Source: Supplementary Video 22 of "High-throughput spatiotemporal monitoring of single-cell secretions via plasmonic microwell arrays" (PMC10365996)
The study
The authors build a label-free gold nanohole sensor with microwells that images material released by single living cells, and use it to follow secretion and cell death over hours.

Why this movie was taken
It belongs to the cell-death experiments. A single human K562 leukaemia cell in a 200 µm wide well was treated with 10 µM shikonin to trigger necroptosis. The gold carries no receptor, so any released material that binds can be detected. This is a computed map, not a cell image: colour is the absolute change in transmitted light from the first image, background-corrected (bar 0 to about 9,000, dark blue to dark red; higher values presumably saturate). Pixels the tracked cell has occupied are removed. The dotted circle is unlabelled, probably the well border. One panel; images every 2 min; printed clock 0 to 602 min (its zero relative to treatment is not stated). No scale bar.

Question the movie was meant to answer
Does signal appear around the treated cell, and if so when, how fast, how far and in what spatial pattern?

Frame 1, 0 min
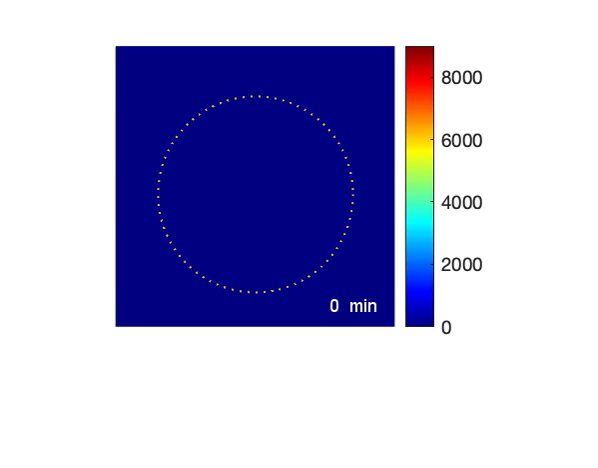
A single K562 cell, a human leukaemia line that grows in suspension, sits in a microwell whose floor is nanostructured gold. While its plasma membrane is intact, the cell keeps its cytosolic proteins, nucleotides and organelles inside and releases only small amounts of material by secretion or vesicle shedding. Shikonin is expected to change that. In other work it triggers necroptosis, in which RIPK1 and RIPK3 activate MLKL, MLKL oligomers permeabilise the plasma membrane, and the cell swells and spills its contents. Bare gold should adsorb much of that material non-specifically, and anything that settles within a few hundred nanometres of the surface changes the local refractive index and so the light transmitted. The map therefore reports total material reaching the floor, not any named molecule, and as an absolute change it hides the sign.

The experiment asks whether the dying cell leaks gradually or ruptures abruptly, and how far its contents spread before they bind or are diluted.

The floor reads zero throughout the well and beyond it, but this is the reference image, so it must. The cell itself is not shown, and the frame cannot tell us whether it is healthy, already committed to death, or beginning to leak.

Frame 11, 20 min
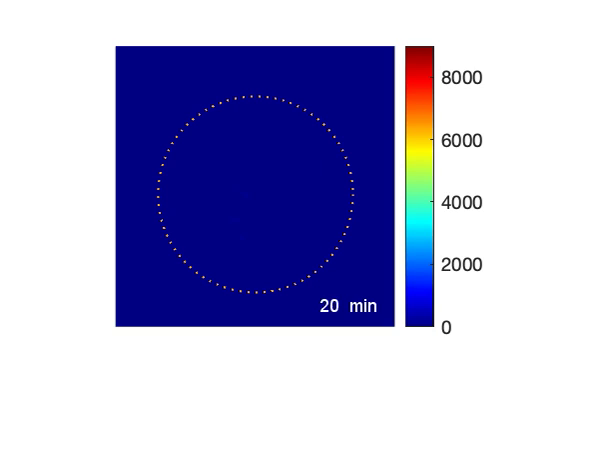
The cell has not released a detectable bulk of its contents in the first 20 minutes, so its plasma membrane is probably still a working barrier. A soluble cytosolic protein diffuses 100 µm in roughly a minute. Had the membrane opened widely, material should already have spread over the gold between the cell and the well wall, yet the floor stays close to zero almost everywhere.

The only differences are a few very faint patches near the middle of the well, barely above zero. They could be traces of secreted protein or vesicles, but slight movement of the cell's edge or noise would look the same, so I would not call this leakage.

A silent period fits necroptosis: in other work, RIPK1–RIPK3 assembly and MLKL activation precede membrane failure, often by an hour or more. The map cannot show whether those steps have begun here.

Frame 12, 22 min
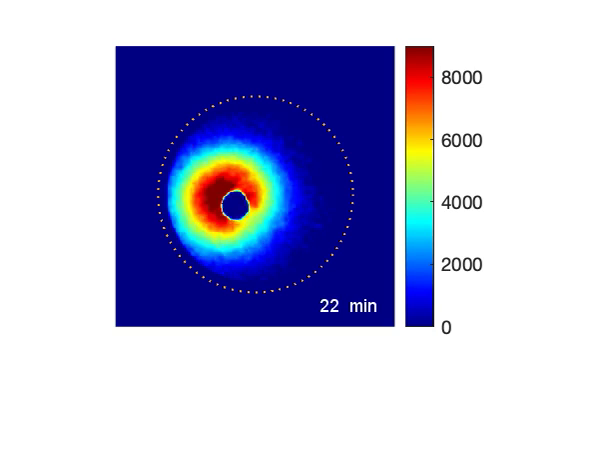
The cell's plasma membrane has failed abruptly. Within one two-minute interval the floor goes from almost nothing to a dense halo that reaches the top of the scale beside the cell, whose own footprint is masked out. Bright-field imaging of the same cell shows it collapse from a dark, refractile body to a pale ghost in the same interval. This fits the lytic end of necroptosis, with MLKL-damaged membrane giving way and cytosolic protein pouring out, though neither view identifies the pathway or the molecules.

The contents fade smoothly outward over roughly 60–70 µm, as expected of diffusion from a single source. The far side reads near zero here, but in bright-field the whole floor dims slightly, about 5% as much there as beside the cell, and the map's background correction probably removes so low and even a level. A dilute fraction may therefore have reached the far wall, as I expected of soluble protein, while most binds close by.

The deposit is heavier toward the nearer wall, where it ends sharply. In other cells necroptosis often ends in a membrane blowout at a single site (PMC7305196), so a one-sided breach could explain the bias; drift or confinement by the wall could too.

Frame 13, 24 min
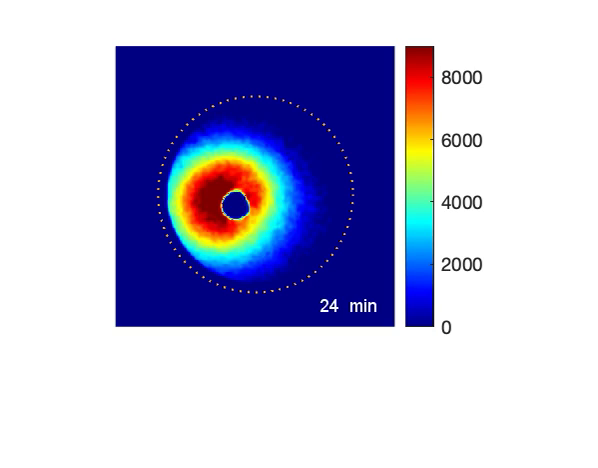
The cell's contents are still accumulating on the gold, but far more slowly than in the initial burst: these two minutes add about a quarter to the signal the first image captured. The saturated zone beside the cell has widened toward the nearer wall, and intermediate signal levels have advanced by about 5–10 µm on most sides, least on the upper side. Most of the material released in this first phase therefore probably escaped at rupture. The rest could be continuing leakage through the broken membrane, or already released protein still adsorbing; saturation beside the cell hides how fast deposition continues there.

The far side still reads nearly zero, but bright-field imaging of the same well shows its floor dimming further, to about a tenth of the change beside the cell. That supports a dilute soluble fraction reaching the far wall, below the map's corrected baseline, with capture near the cell and dilution above keeping it sparse. The bias toward the nearer wall persists, and the deposit's sharp edge coincides with the foot of the well wall in bright-field, so it is a physical boundary or the limit of the analysed floor rather than a diffusion front.

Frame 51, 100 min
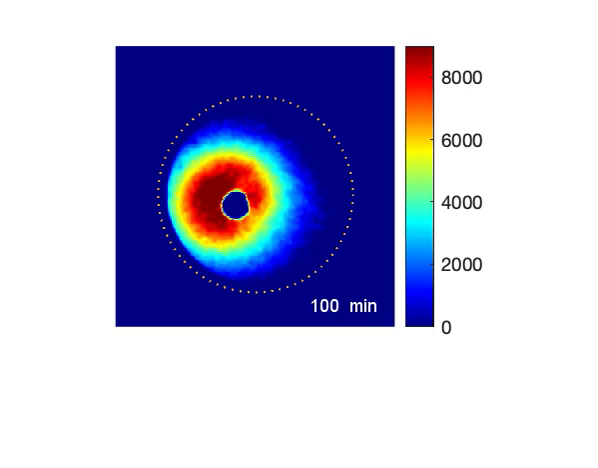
The ruptured cell has not finished: after the burst its remains release more material slowly. Over these 76 minutes gold about 50 µm away on the upper side gains about 13% (from roughly 4,600 to 5,200), gold facing the well centre gains about as much, and intermediate levels there move outward by about 3 µm. Most of this comes after about 48 minutes. Gold at similar levels beside the nearer wall stays flat or falls slightly, so a lamp or baseline change, which should act on all sides, is an unlikely cause. In a second shikonin-treated cell from the same study that only burst, matching gold stayed level.

In other cells, necroptotic release of the nuclear protein HMGB1 also comes in a burst mode lasting about 7 minutes and a sustained mode of about 110 minutes, the latter probably helped by membrane repair (PMC6203740). This cell may combine both, though the map cannot say what is leaking or why the slow phase favours the side away from the wall.

The lopsided deposit from the burst persists, so that material is probably adsorbed firmly; free protein would disperse within minutes. The far side still reads nearly zero after background correction, and the remains have stayed in place.

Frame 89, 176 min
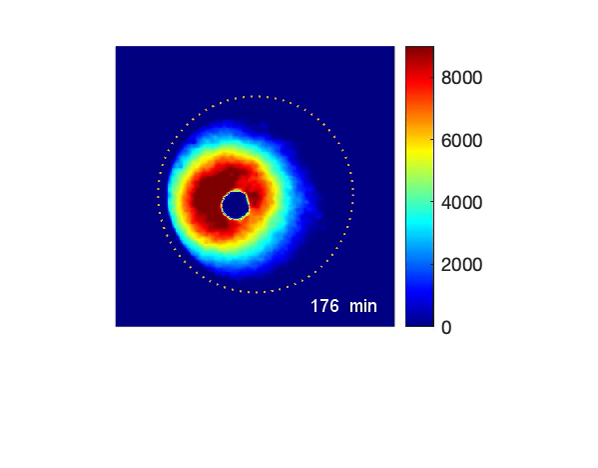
The dead cell's remains keep releasing material slowly. Over these 76 minutes gold 40–56 µm away gains about another 10–13% on the upper side and toward the well centre, while gold beside the nearer wall again shows no gain. The saturated zone has grown by about half in area, though only by a few micrometres at its edge, and a new small patch next to the cell, on the side facing the well centre, has climbed to the top of the scale. The rise is gradual, with no second burst.

The gain is strongest within about 60 µm, and the faint outer fringe has barely advanced. A slow leak would look like this if most of the material binds soon after escaping, as would release of large, slow-moving contents such as protein complexes or membrane fragments. Settling of the corpse against the gold could lift the signal only right beside it, so it cannot explain gains tens of micrometres away, and slow rearrangement of the adsorbed layer should also affect the wall side. The masked footprint is almost unchanged, so the remains have not moved away.

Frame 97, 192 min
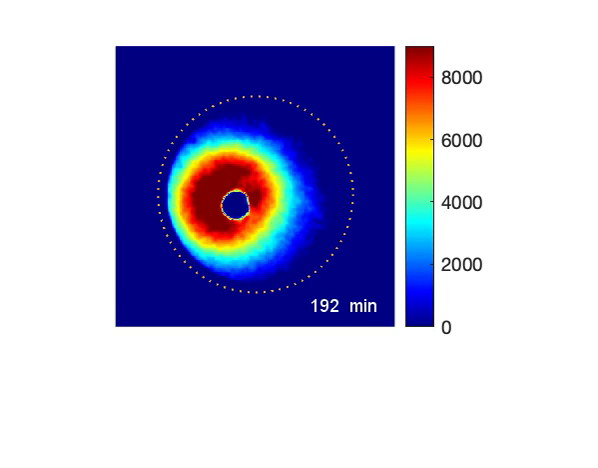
The ruptured cell's deposit reads higher after these 16 minutes, but most of the rise is not release. Between 182 and 184 minutes gold at low and intermediate levels gains about the same amount, some 250 units, and the whole deposit stays at the new level. The gold beside the nearer wall, which gained nothing in the previous hours, rises by a similar amount. A shift in baseline explains that best, since leaking material should add most near its source; a sudden pulse of soluble protein spread evenly over the floor is much less likely. It also explains why the faint outer fringe fills in, on the upper side and toward the well centre.

Beyond this shift, gold on the upper and centre-facing sides gains about 130 units more than gold by the wall, roughly the same hourly rate as before, so the slow leak from the remains probably continues. The saturated zone and the small patch facing the well centre are slightly larger, helped by the shift.

There is no second burst, the lopsided shape persists, and the unchanged masked footprint gives no sign that the remains have moved outside it.

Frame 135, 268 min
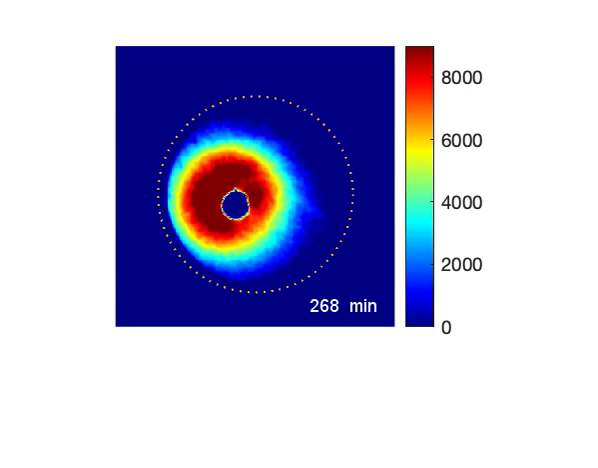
The dead cell's remains still release material slowly over these 76 minutes. Gold 40–56 µm away gains about 5–7% on the upper side and toward the well centre, and high and intermediate levels there move outward by about 1–4 µm, while gold beside the nearer wall does not gain. The hourly rate is somewhat lower than before 176 minutes, as expected if the supply inside the ghost, or the opening it leaks through, is shrinking. Next to the remains, the small patch facing the well centre has grown by a few micrometres and is closing the gap to the main saturated zone.

The faint outer fringe does not keep rising. It has receded slightly on the upper side while one streak toward the well centre reaches a little farther, so its changes are mostly small swings of the baseline rather than an advancing front.

The masked footprint gains a small notch, about 3 µm, on its upper side from about 206 minutes. In bright-field at 252 and 268 minutes the tracked outline throws out a thin spur there that is gone in the next image, with no fragment visible, so a tracking error is more likely than shedding.

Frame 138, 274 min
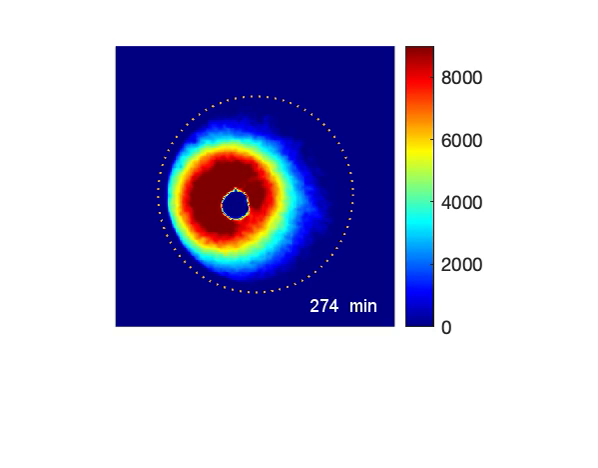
The dead cell's remains show no clear new release over these six minutes. The deposit reads higher almost everywhere at once, by about 300–350 units at low and intermediate levels alike: the saturated zone next to the remains has widened and nearly joined the patch facing the well centre, while the faint fringe has filled in again on the upper side and toward the well centre. Material leaking from the remains should raise the signal most strongly near its source. An equal rise at all levels looks like the baseline fluctuation I inferred at 268 minutes, although a small pulse of soluble protein, captured across the halo, cannot be excluded.

Such an offset can push gold already near the top of the scale into saturation, so the patch's sudden growth here is not evidence of shedding. The slow gain of the previous hours does not depend on it, because that gain showed on unsaturated gold and only on the upper and centre-facing sides. The lopsided deposit and the masked footprint are otherwise essentially unchanged, so the adsorbed material remains in place.

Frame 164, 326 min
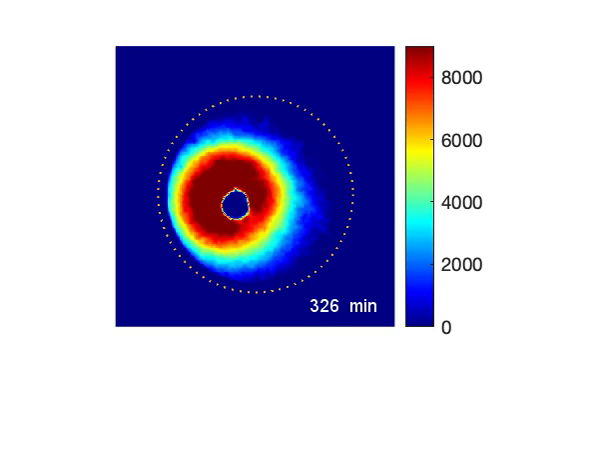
The dead cell's remains continue their slow release over these 52 minutes, with no new burst. Gold out to about 55 µm gains roughly 200–300 units on the upper side and toward the well centre, high and intermediate levels there move outward by up to about 1 µm, and gold at intermediate levels beside the nearer wall and in the faint fringe gains nothing. A baseline offset would have lifted all of them, so this is more probably further deposition, at a lower hourly rate than in the first three hours.

The patch facing the well centre has now merged with the main saturated zone above the remains. Gold just below the top of the scale needs little extra to saturate, so the merging itself could come from either the slow gain or a brief high reading.

The fringe flickers without a lasting advance, and the far side stays nearly empty after background correction. The unchanged masked footprint, notch included, gives no sign that the remains have moved outside it. About five hours after rupture, the contents spilled in the burst remain bound where they first landed.

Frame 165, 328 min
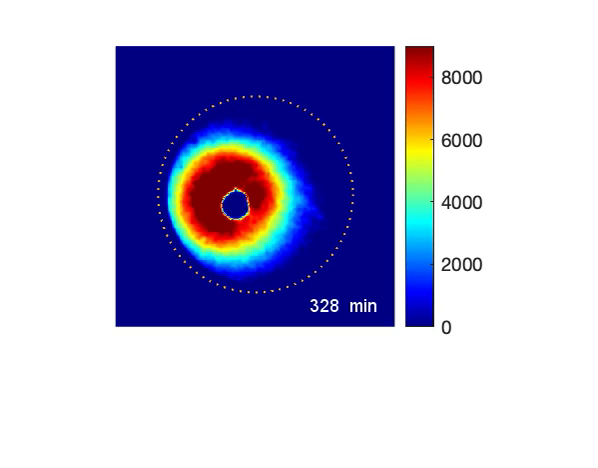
The dead cell's remains release nothing detectable in these two minutes, and the deposit reads lower almost everywhere, by about 340–370 units at low and intermediate levels alike. The saturated zone has shrunk by a few micrometres, the patch facing the well centre is almost separated from it again, and the faint fringe has pulled back on the upper side and toward the well centre, leaving only a short streak.

Firmly adsorbed protein is unlikely to leave high- and low-coverage gold together this fast after holding its pattern for hours. A drop in baseline is the likelier cause, though a little loosely bound material detaching cannot be excluded.

The merging seen at 326 minutes therefore depended on a high baseline reading and reversed at once. The slow gain near the remains is a separate matter: it rests on hours of one-sided change in unsaturated gold, which a uniform drop does not touch. The lopsided gradient and the masked footprint are unchanged.

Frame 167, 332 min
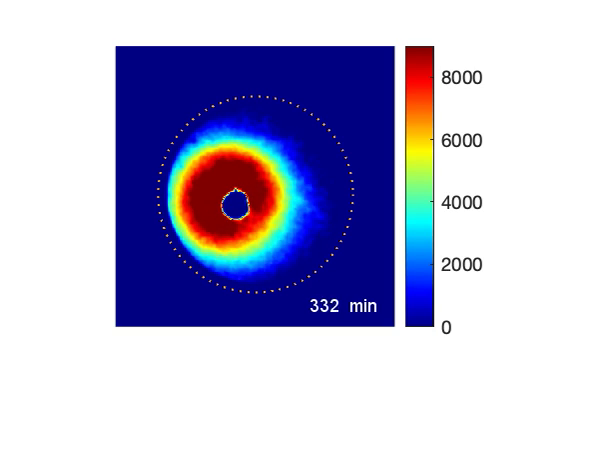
The dead cell's remains show no clear sign of a second release over these four minutes; the deposit reads higher almost everywhere again, mostly in the last two. The patch facing the well centre has rejoined the saturated zone, now as one broad region above the remains, and the faint fringe has spread several micrometres on the upper side and toward the well centre. The fringe moves farthest where the deposit thins gradually and hardly at all at the steep edge by the nearer wall, as expected if a small offset were added to an unchanged layer of adsorbed protein.

The drop at 328 minutes and this quick recovery strengthen the case for baseline fluctuation: firmly bound protein is unlikely to leave and return in minutes. A small pulse of soluble protein captured across the halo remains possible, but only a rise that lasts would support it. The unchanged masked footprint gives no sign that the remains have moved or fragmented.

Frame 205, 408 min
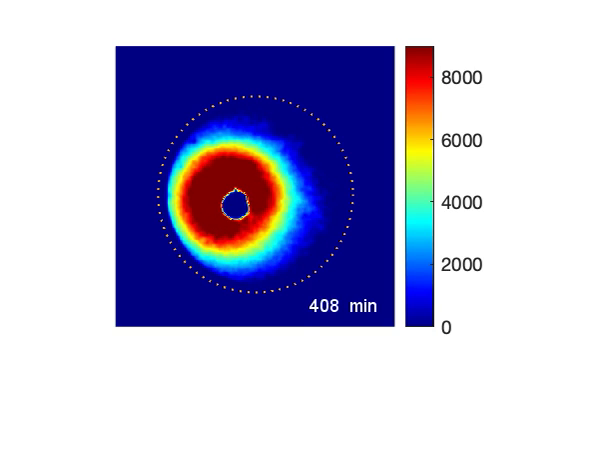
The dead cell's remains are still releasing material over these 76 minutes, with no second burst. The saturated zone has filled out by about 2–3 µm, mainly along its upper rim, toward the well centre and along the lower side, and it stays merged with the former patch from about 370 minutes. Unsaturated gold 40–56 µm away gains about 300–370 units above and toward the well centre. The faint fringe shows no lasting advance.

Baseline fluctuation explains the short flicker I described at 332 minutes but not this slower gain, because high levels rise without low ones. A drift in optical gain does not explain it either: gold near 4,900 by the nearer wall changes by less than 1%, while gold at the same level above the remains gains about 4%. Continued leakage that binds near its source fits best. Adsorbed protein rearranging on the gold could contribute, but it would have to do so on one side only.

The tracked outline of the corpse in bright-field is about a tenth smaller in area than at 332 minutes, as if the ghost were shrinking as it empties; lower contrast could exaggerate this. The masked footprint cannot show it, because every position the cell has occupied stays masked.

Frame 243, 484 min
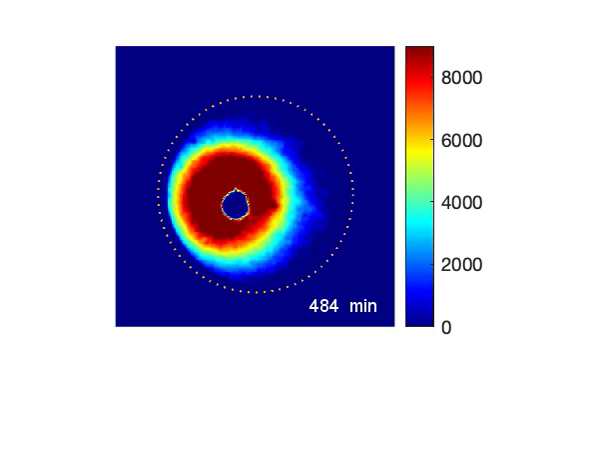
A compact particle, probably cell debris, crosses the well and another sticks while the corpse's slow leak fades. From 426 to 438 minutes a patch roughly 15 µm wide enters about 90 µm from the remains on the side facing the well centre. It passes within about 40 µm of them and leaves along the lower flank, moving steadily at about 10 µm per minute. It adds signal wherever it is and leaves none behind, so it is something drifting just above the gold, not a release. A broad patch on the centre-facing side at 436 minutes lasts one image.

At 480 minutes a point several micrometres across jumps to the top of the scale, about 25–30 µm from the masked footprint on the side facing the well centre, and a small dark spot appears there in bright-field. Leaking soluble protein would spread into a smooth gradient, so a bleb or membrane fragment fits better, though its origin is unknown and only persistence would show that it has stuck.

Unsaturated gold still gains above and toward the well centre, but at about half the previous hourly rate or less on the upper side. The corpse's bright-field outline has shrunk by a further tenth or so in area.

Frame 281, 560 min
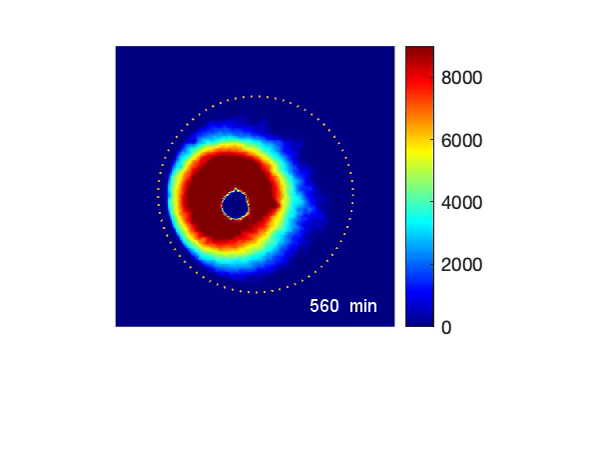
The dead cell's slow release has almost stopped. Over these 76 minutes unsaturated gold 40–66 µm away gains only about 1–2% above the remains and toward the well centre, hardly more than gold beside the nearer wall. The saturated zone still fills slightly on the lower side and between the remains and the sharp point. Most of what could leak and bind has probably now left the ghost, or the nearby gold has little free surface. In bright-field the corpse has meanwhile become smaller and denser, its tracked outline losing about a quarter of its area, which suggests collapse of an emptied ghost, although lower contrast could exaggerate this.

The compact object that appeared on the side facing the well centre has stuck to the gold. The point keeps its place and size throughout, which meets the test of persistence I set at 484 minutes, so an adsorbed membrane fragment or protein aggregate is likely, its origin unknown.

Broad patches brighten the lower flank at 514 minutes and the centre-facing side at 528, each for a single image. They leave nothing behind, so they are passing material or brief shading, not release. About nine hours after rupture, the lopsided deposit remains bound with no visible loss.

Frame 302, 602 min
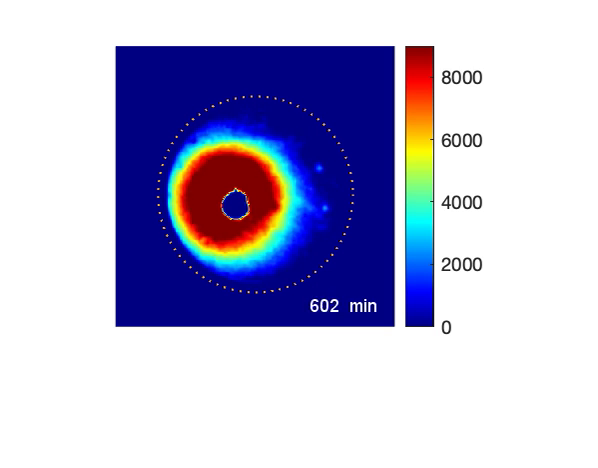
Two more particles, probably cell debris, have stuck to the gold well away from the dead cell's remains, about 90–95 µm from their centre on the side facing the well centre. One arrives between 560 and 562 minutes, the other between 588 and 590. Each appears abruptly as a compact spot about 7 µm wide reading roughly 1,800–2,300, then holds its place to the end, which suits adsorbed membrane fragments, vesicles or protein aggregates better than soluble leakage. Other necroptotic cells shed vesicles mostly 0.2–0.8 µm across (PMC5501695), and a particle that small could look this size once blurred. Their source is untraceable, and particles from the medium remain possible. Similar landings within the saturated deposit would be hidden.

The original deposit and masked footprint are otherwise essentially unchanged. Overall, the record shows at least 20 quiet minutes, one abrupt spill, then slow one-sided release that fades by about eight hours. After allowing for baseline shifts, that slow phase added about 60–75% to the gold 50–66 µm from the remains, above and toward the well centre, and almost nothing beside the nearer wall. This fits lytic death with both burst and sustained release, but the map alone cannot establish necroptosis.

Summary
A K562 cell keeps its contents inside an intact plasma membrane; shikonin is expected to break that barrier through MLKL. Bare gold beneath captures whatever escapes and binds. For the first 20 minutes almost nothing reached the floor. Between 20 and 22 minutes the membrane failed: a dense halo appeared, and in bright-field the same cell collapsed to a pale ghost. By 26 minutes this burst was over. Its lopsided shape, heavier toward the nearer wall, lasted nearly ten hours, so the material is firmly adsorbed.

A slow second phase followed. Unsaturated gold 50–66 µm away, above the remains and toward the well centre, gained about 60–75% after allowing for baseline shifts, with a time constant of roughly 2.5–4 hours, levelling off near 480 minutes. Gold by the nearer wall gained almost nothing. The corpse's outline shrank late. A particle drifted across the floor at 426–438 minutes, and others stuck at 480, 562 and 590. There was no second burst. The record fits lytic death with burst and sustained release but does not identify the pathway.

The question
The movie answers whether, when and in what pattern, and partly how fast and how far. Signal surrounds the treated cell. The 20- and 22-minute frames bracket its onset; the burst is about four-fifths captured by 22 minutes and complete by 26, and the slow phase takes hours. Two-minute sampling cannot resolve the burst, and saturation hides its peak and total. The main deposit lies within about 60–70 µm, with a faint fringe reaching about 80–90 µm toward the well centre. Bright-field shows slight dimming to the far wall that the map's background correction removes, so "empty" there means low, not zero. A burst-only shikonin cell stayed nearly level after its spill, and an apoptotic cell showed only traces close to it. Delay after treatment is unknown, and with no inhibitor the cause is not shown.

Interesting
The burst and the slow phase favour different sides. The burst is heaviest toward the nearer wall; the later gain is on the opposite sides. A blowout at one site of the membrane, as seen in other necroptotic cells (PMC7305196), could direct the first spill, with later leakage through another opening; confinement by the wall or flow could also contribute. The asymmetry is certain, its cause is not. Fast membrane imaging in centred cells would help.

The slow gain is very probably real, because baseline or lamp drift would have acted on the wall side too. It resembles the sustained mode of HMGB1 release in other cells, about 110 minutes against 7 for a burst, which needs the membrane-repair protein CHMP4B (PMC6203740). Tagging HMGB1, or removing CHMP4B, would test whether nuclear protein is the slow component.

Compact particles stick hours after rupture, two about 90 µm away. The landings are certain; their origin is a guess. Membrane dye, with cell-free wells as controls, would test whether they come from the corpse.

